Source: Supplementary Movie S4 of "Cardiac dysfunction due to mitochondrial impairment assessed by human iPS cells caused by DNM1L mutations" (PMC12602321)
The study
The authors made induced pluripotent stem cells from two children with DNM1L missense mutations (DNM1L encodes Drp1, a mitochondrial division protein), turned them into cardiomyocytes, and compared their mitochondria, calcium handling and beating with cells from a healthy donor.

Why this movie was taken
It is one of 15 movies of the motion analysis, which fits three cell lines (control, patient 1, patient 2) each at five isoproterenol conditions (before drug, 0.03, 0.1, 0.3 and 1.0 µM; 5 min per dose). Isoproterenol was used to induce tachycardia. Neither the caption nor the frames say which line or dose this is; file order could suggest control at 0.3 µM or control at 0.03 µM, but this is unsure. Single panel, phase contrast, no fluorescent marker, 4× objective, SI8000 live imaging system. Recordings were 10 s at 150 frames/s; this file has 300 frames, so it was probably resampled. Scale bar 200 µm.

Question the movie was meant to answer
How do the cultured cardiomyocytes move as they beat (rate, contraction speed and relaxation speed) in this condition?

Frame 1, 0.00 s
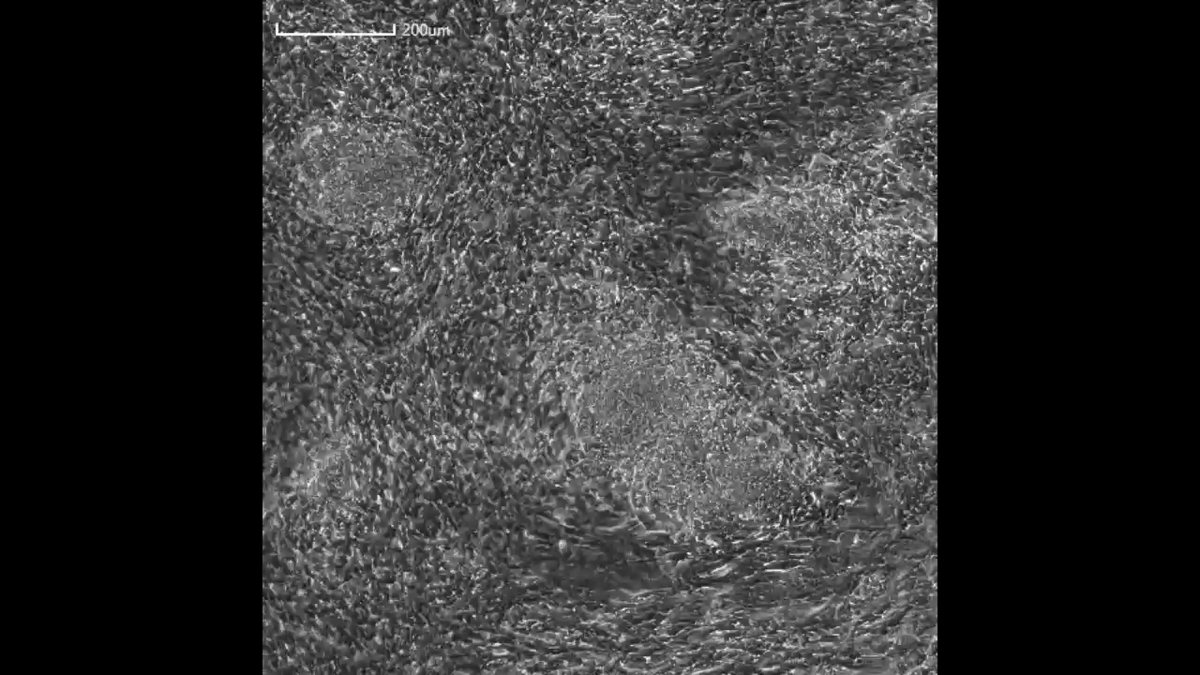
The culture is a confluent sheet of human iPS-derived cardiomyocytes, packed edge to edge. Fine-textured, rounded patches are probably thicker, where cells pile up, while elongated cells or fibres run in parallel around and below them, so pull may be directional there and less ordered elsewhere. Phase contrast cannot separate myocytes from any stromal cells.

In such cultures, cells typically depolarise spontaneously and gap junctions pass the action potential to neighbours. Calcium entering through L-type channels triggers release from the sarcoplasmic reticulum through ryanodine receptors; calcium binds troponin C and myosin pulls on actin. Relaxation follows as SERCA and the sodium-calcium exchanger clear calcium. Mitochondria supply most of the ATP in mature heart muscle, though iPS-derived cells also lean on glycolysis; hence the interest in Drp1, which divides mitochondria.

Isoproterenol activates β-adrenergic receptors, raising cAMP and PKA activity, which should speed pacemaking, calcium entry and calcium reuptake. The motion therefore tests rate, shortening and relaxation together, although this movie's line and dose are unknown.

The sheet is continuous, with no obvious large gaps or widespread rounding-up, so force and excitation could plausibly spread across it. A single frame cannot show whether it is resting or contracted; displacement in later frames must decide that.

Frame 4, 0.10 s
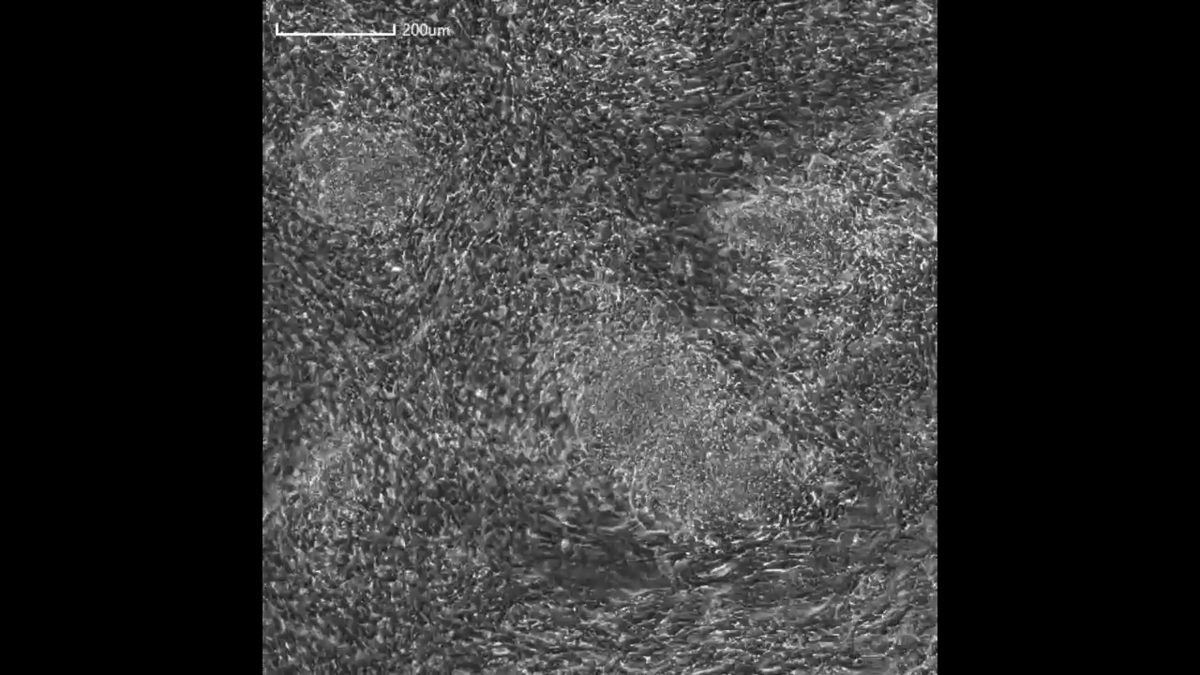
The sheet is mechanically active: cells beside and above the central thick patch are drawn 3-5 µm toward it, and the strip of tissue between that patch and its neighbour slides about 4 µm toward the neighbour. The thick patches themselves and the tissue beyond them move by 1 µm or less. Most of the shift comes in the first 0.03 s, with a little more by 0.07 s; cells at the patch's lower margin then begin to turn while cells farther from it are only just reaching their furthest point. Neighbouring landmarks travel together, so this is a coupled sheet being pulled, not single cells twitching independently.

The abrupt movement and brief turning point fit the fast phase of a contraction, in which calcium released from the sarcoplasmic reticulum lets myosin pull on actin faster than calcium is later cleared. The patch may be a thicker contractile region drawing its neighbours in, or a stiff anchor toward which the thinner sheet shortens. Recoil from an earlier beat remains possible, because the recording starts without a known resting position. A return stroke would help decide, and rate or drug effect cannot yet be judged.

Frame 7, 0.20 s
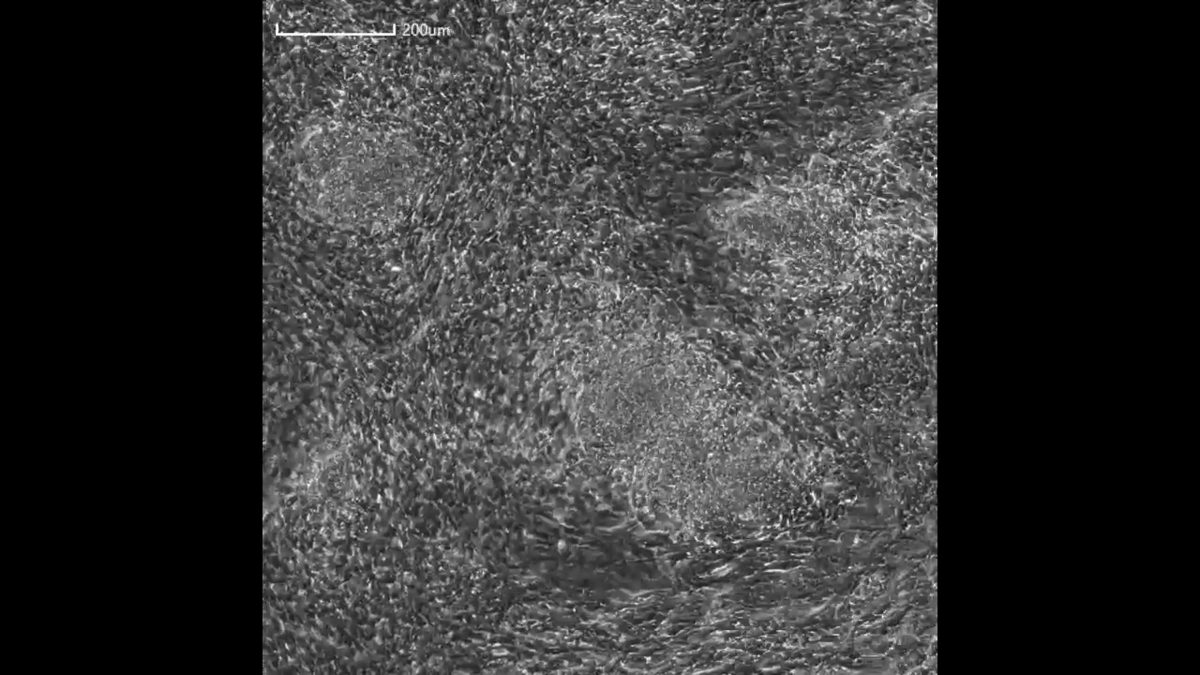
The sheet is now most likely relaxing. Cells that were drawn toward the central thick patch slide back away from it by roughly 3-6 µm, and the strip between the two thick patches returns by about 3 µm, while the patches themselves stay almost still. This is the return stroke the previous note was waiting for. It is spread fairly evenly over the 0.1 s, whereas the inward shift was over within about 0.07 s and mostly took 0.03 s. Fast in and slower out favours contraction followed by relaxation over recoil from an earlier beat, although active shortening elsewhere in the sheet could still contribute.

Underneath, SERCA and the sodium-calcium exchanger are probably lowering cytosolic calcium, so that cross-bridges detach and stretched elastic elements and attachments pull the cells back. Neighbours return together, as expected of a mechanically coupled sheet. Isoproterenol would be expected to speed this phase through PKA acting on phospholamban and troponin I, but one return of unknown completeness cannot show a drug effect.

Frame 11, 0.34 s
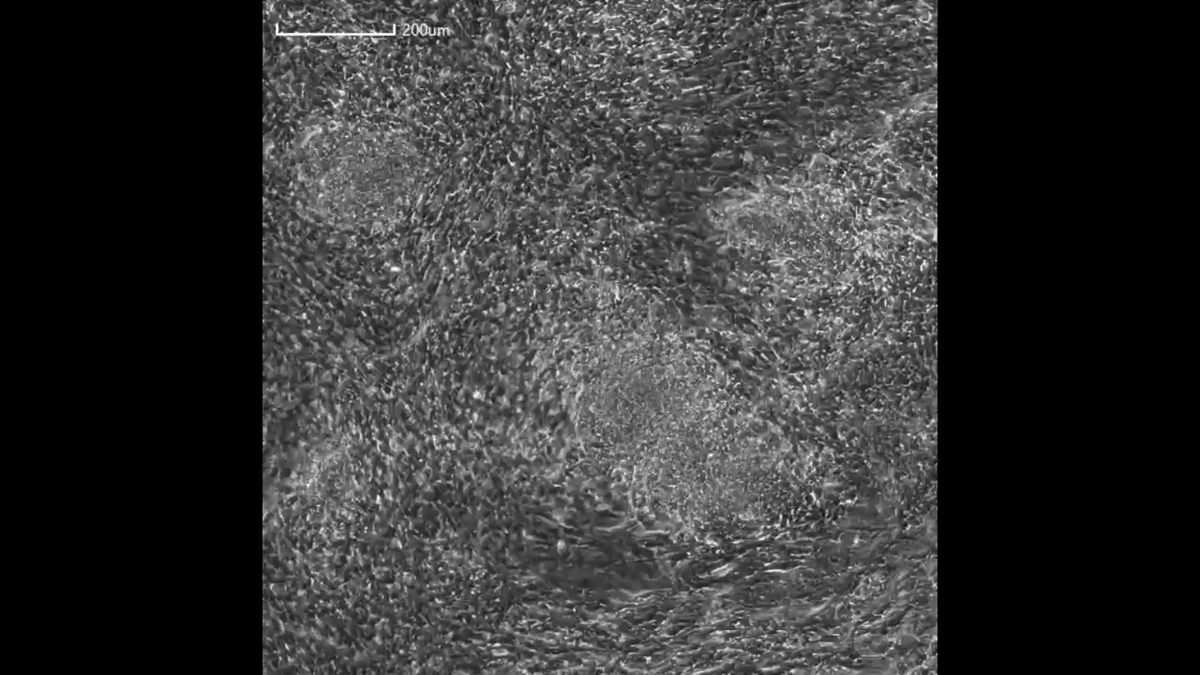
The sheet has probably finished most of its relaxation and is entering diastole, the mechanically quiet phase between beats. Cells beside the central thick patch drift back by only about another micrometre, mostly early in the interval, and then hold their places; the thick patches and the far side show no clear displacement. This slowing tail strengthens the contraction-relaxation reading and suggests the present positions are close to the resting state, although a slower creep below the resolution at this magnification cannot be excluded.

Stillness does not mean the cells are electrically idle. In other iPS-derived cardiomyocytes, weak inward-rectifier potassium current lets the membrane drift toward threshold during this pause, helped by HCN channels and sodium-calcium exchange. Isoproterenol would be expected to steepen that drift and shorten the pause. No second contraction has appeared yet, so the beating rate remains unknown; the next inward stroke will supply the first interval.

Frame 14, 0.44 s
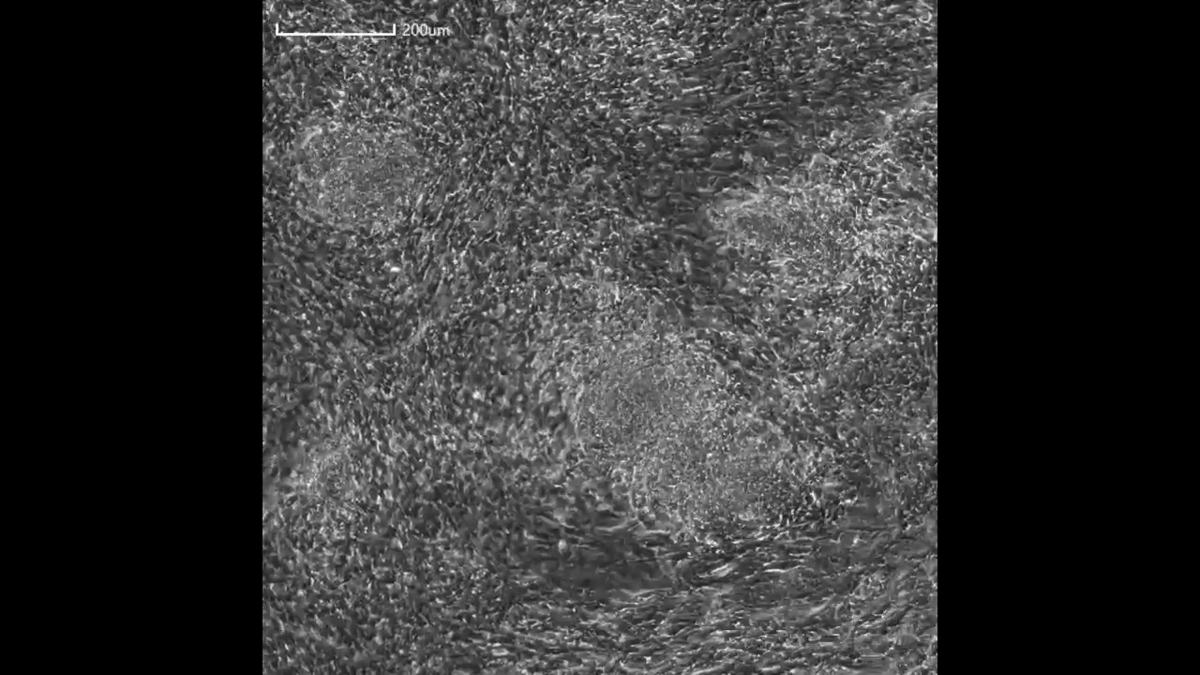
The sheet stays in diastole for most of this interval and starts its next contraction at the end. Cells beside the central thick patch hold their positions until about 0.40 s. In the last 0.03 s, cells at the patch's lower margin, just above it, and in the strip between the two thick patches all shift by about 2 µm in the direction of the first stroke, while the patches and a cell about 300 µm from the lower margin have not yet moved. Several regions starting together makes this a real onset rather than a local twitch.

Pacemaking has probably brought the sheet to threshold, and the first released calcium is recruiting cross-bridges. The quiet period just before supports the earlier view that relaxation was essentially complete. The margin cells are now about as far from rest as they were when the recording opened, so the two moments probably mark the same phase of successive beats. That puts beats roughly 0.44 s apart, near 136 per minute. This is fast and compatible with β-adrenergic drive, but intrinsically fast cells could do the same.

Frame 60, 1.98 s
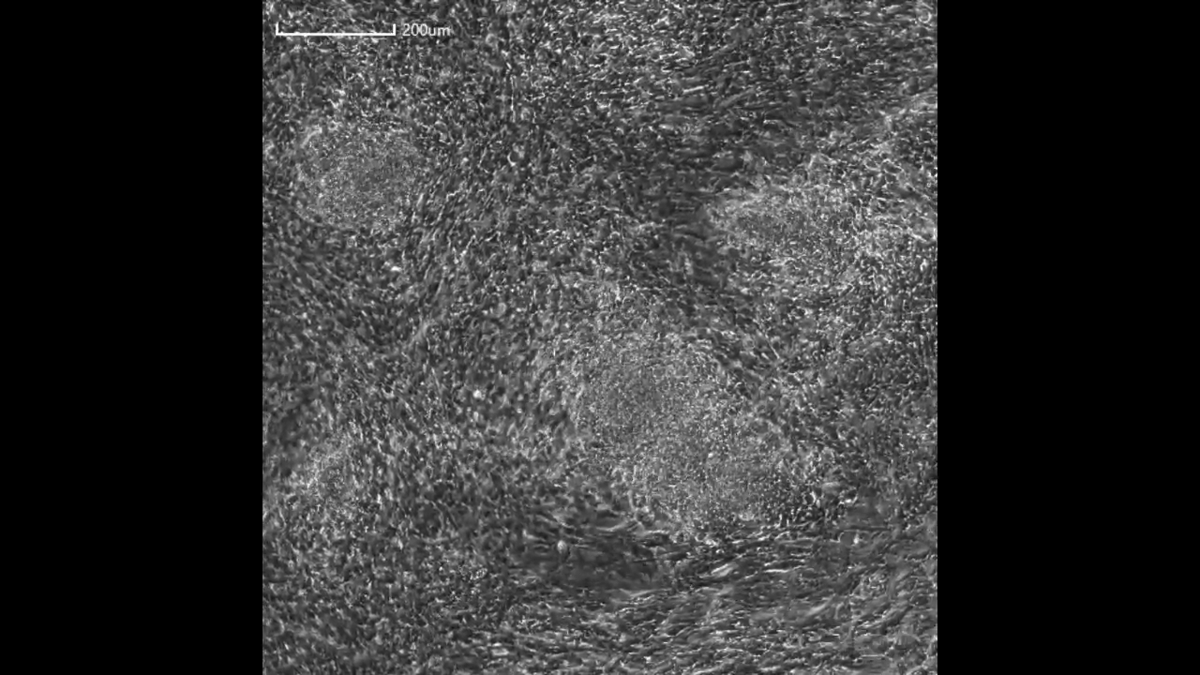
The sheet is in a sustained, regular beat and is now late in relaxation. Four contractions peak in this interval, near 0.50, 0.97, 1.41 and 1.85 s. An apparent hold of the second one from 0.57 to 0.70 s comes from repeated video frames, not from prolonged contraction. In the latest cycle the cells stay quiet for nearly 0.2 s, then move toward the central thick patch between 1.74 and 1.81 s, peak at about 1.85 s and are almost back by 1.98 s. A cell below the patch's edge travels about 7 µm, while one farther up, about 300 µm away, moves nearly 5 µm and peaks about 0.03 s later, so shortening or local stiffness is uneven across the sheet.

The cycle lasts 0.44 s, about 136 beats per minute. Counting back three cycles from the latest onset reaches the one seen near 0.42 s.

Cells return to nearly the same resting places with no visible disruption, so calcium removal is probably fast enough for near-complete mechanical relaxation at this rate. Regular pacemaking with coupled spread probably sustains this, but β-adrenergic drive cannot be separated from a fast intrinsic rate.

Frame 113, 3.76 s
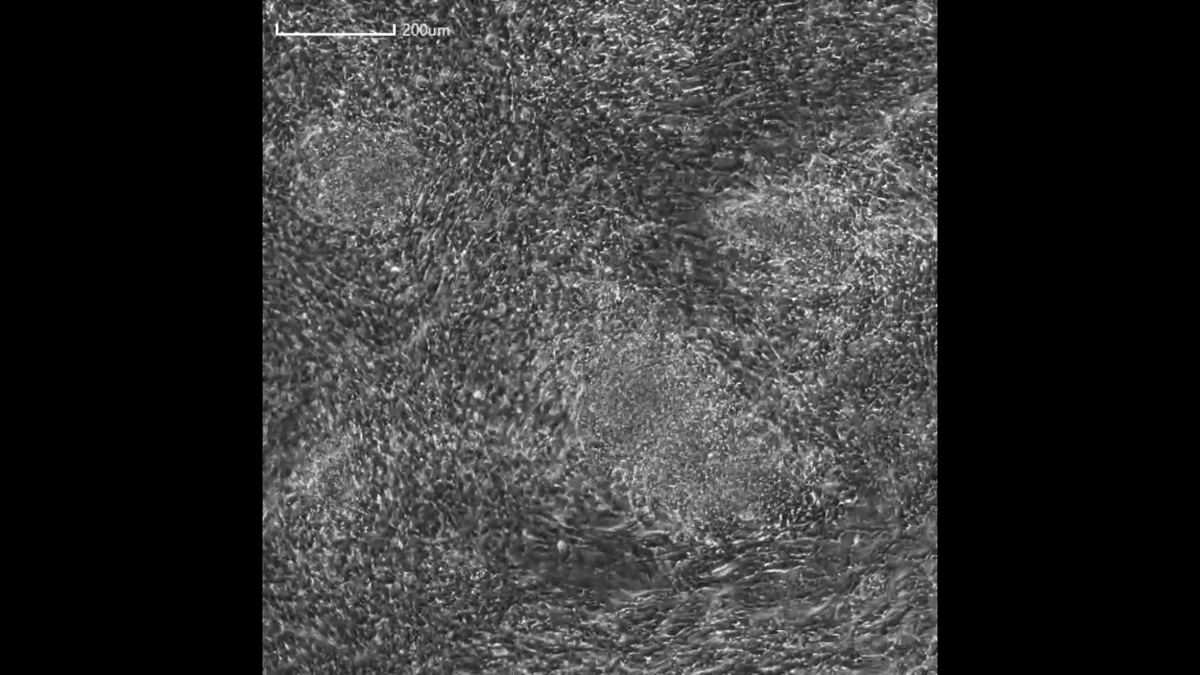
The sheet keeps its rhythm through four more contractions, with no visible sign of fatigue. In the latest cycle, cells beside the central thick patch rest until about 3.52 s; the cell below its edge makes most of its inward stroke by 3.56 s, peaks at 3.59-3.62 s, is already returning at 3.66 s and is almost back by 3.76 s. This matches the phase at 1.98 s, four 0.44 s cycles earlier, so a rate near 136 beats per minute holds.

The cell below the patch's edge again travels about 7 µm and the one farther up nearly 5 µm, so the uneven pull is a stable property of the sheet. The upper cell starts later and peaks about 0.05 s later. In other iPS-derived sheets excitation travels at about 0.1-0.2 m/s (PMC7844414, PMC7511828) and would cover the roughly 300 µm between them in about 1-3 ms, so passive dragging or local mechanics is a likelier cause than conduction.

Similar amplitude and near-complete return suggest that calcium release and reuptake remain balanced and that ATP supply meets this short-term demand. They do not reveal mitochondrial health, the line or the dose.

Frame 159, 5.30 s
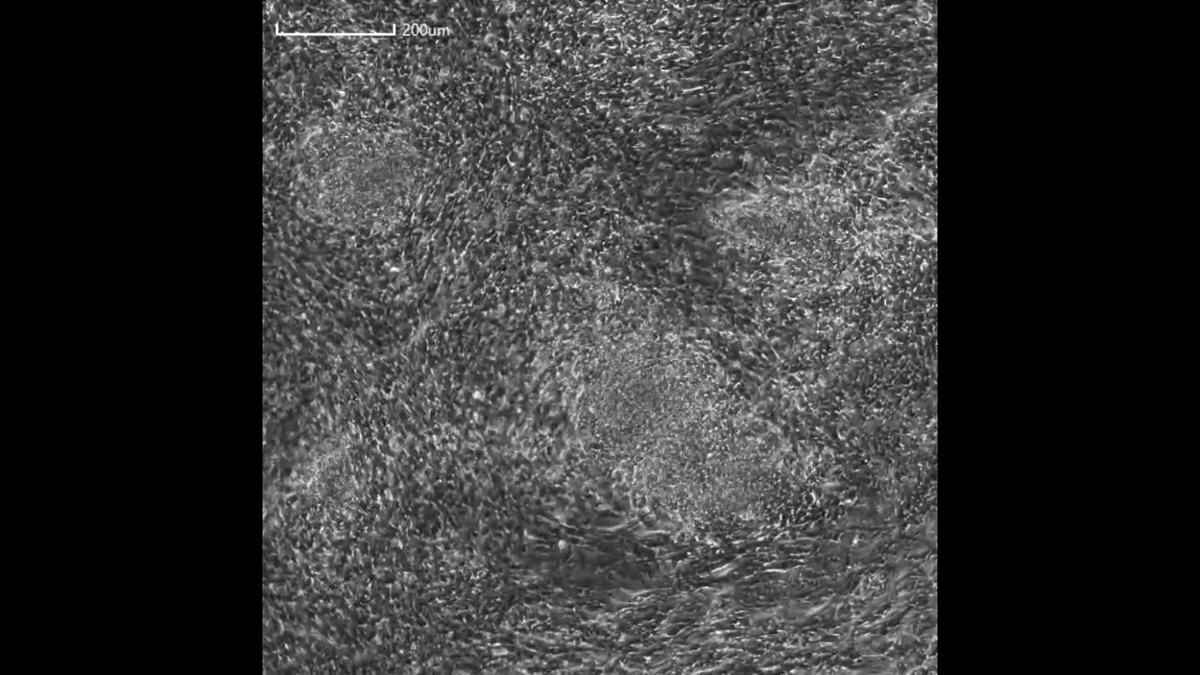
The sheet keeps its rhythm and is leaving diastole for another contraction. Three beats have peaked since 3.76 s. In the latest, the cell below the central thick patch is partway inward at 4.87 s, peaks at 4.93 s, is mostly back by 5.03 s and rests from about 5.10 s. By 5.30 s it has shifted about 2 µm inward again. Counting from the onset near 0.42 s, 11 cycles of 0.44 s fit, so pacemaking shows no drift from 136 beats per minute.

The upper cell, about 300 µm away, has hardly begun to move inward at 4.87 s and stays inward longer. Just before each inward stroke, the part of the sheet on the upper cell's side, away from the patch, slips up to 1 µm the other way for a few hundredths of a second, most strongly farthest from the patch. Something beyond the imaged field on that side probably starts to shorten slightly earlier and tugs this region outward before the patch margin wins. Such opposing pulls could explain the upper cell's delay without slow conduction.

Amplitude and resting positions are essentially unchanged, suggesting stable calcium cycling.

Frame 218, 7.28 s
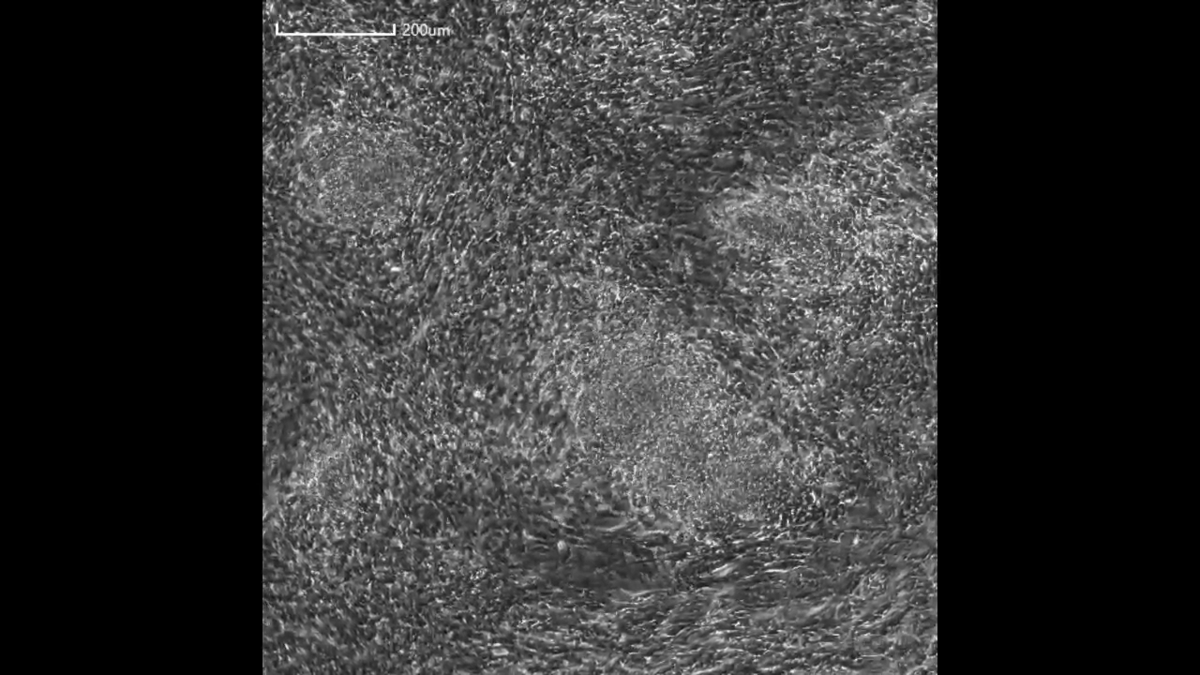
The sheet keeps the same beat through five more contractions and is late in relaxation again. In the latest cycle, the cell below the central thick patch stays at rest until about 7.05 s, is pulled inward by 7.11 s, peaks near 7.15 s and is almost back at 7.28 s. That fits four 0.44 s cycles after the onset at 5.30 s, so pacemaking still runs near 136 beats per minute. The cell's travel, about 7 µm, is also unchanged.

The upper cell moves nearly 5 µm, peaks at about 7.18 s and is still slightly inward at 7.28 s, when the lower one has nearly recovered. This delayed return recurs, so it probably reflects local stiffness or dragging by neighbours, though locally slower calcium removal is possible.

Motion fills roughly half of each cycle, leaving a clear diastole in which SERCA and sodium-calcium exchange can probably restore calcium. All five beats are nearly equal in strength at the lower cell, within a few tenths of a micrometre, with no alternation and no missed contraction.

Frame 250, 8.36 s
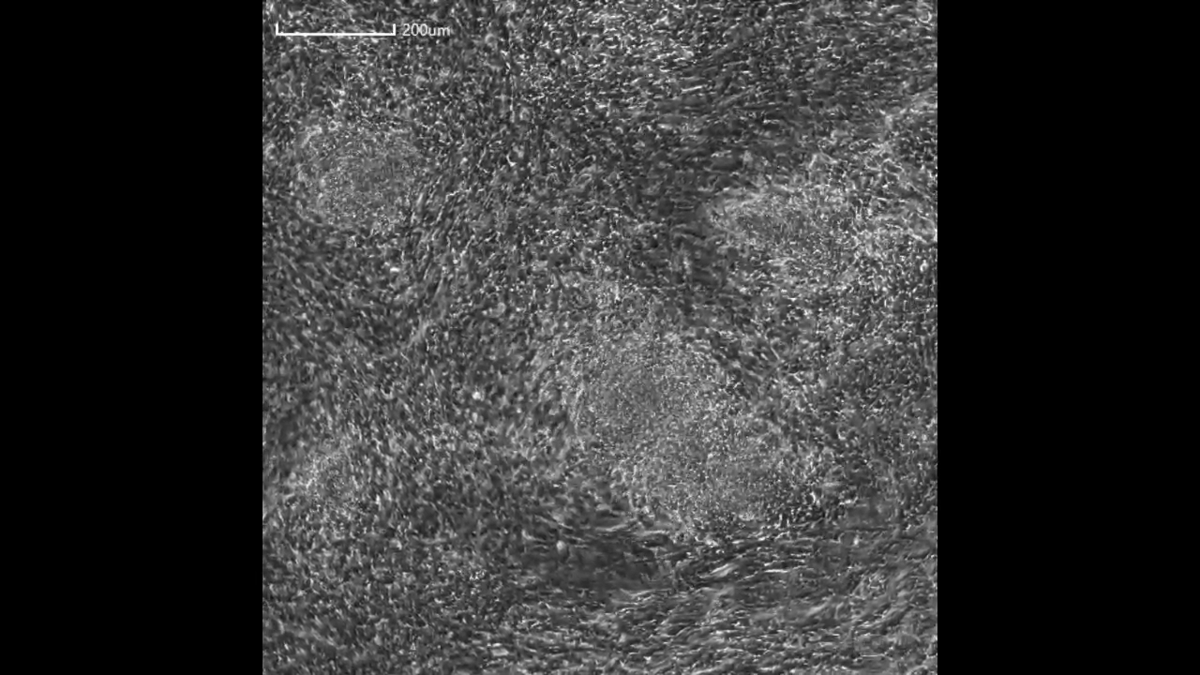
The sheet completes two more beats and is back in diastole, with no sign of failing recovery. In the second, the cell below the central thick patch is near rest at 7.92 s, most of the way inward at 7.99 s and furthest in at 8.02 s. It is already returning by 8.09 s, near rest by 8.19 s and quiet to 8.36 s. Peak excursion is about 7 µm, the same as before, so contraction strength is steady.

The upper cell again moves less, about 4.5 µm, peaks a few hundredths of a second later and settles later, supporting lasting mechanical unevenness. At 8.36 s the far part of the sheet on the upper cell's side has slipped about 0.7 µm away from the patch, the small outward tug that has preceded earlier strokes, so the next onset is probably imminent, as a 0.44 s cycle predicts.

Short activation followed by a quiet period fits prompt calcium removal and cross-bridge detachment, but does not separate isoproterenol's effect from intrinsically fast kinetics.

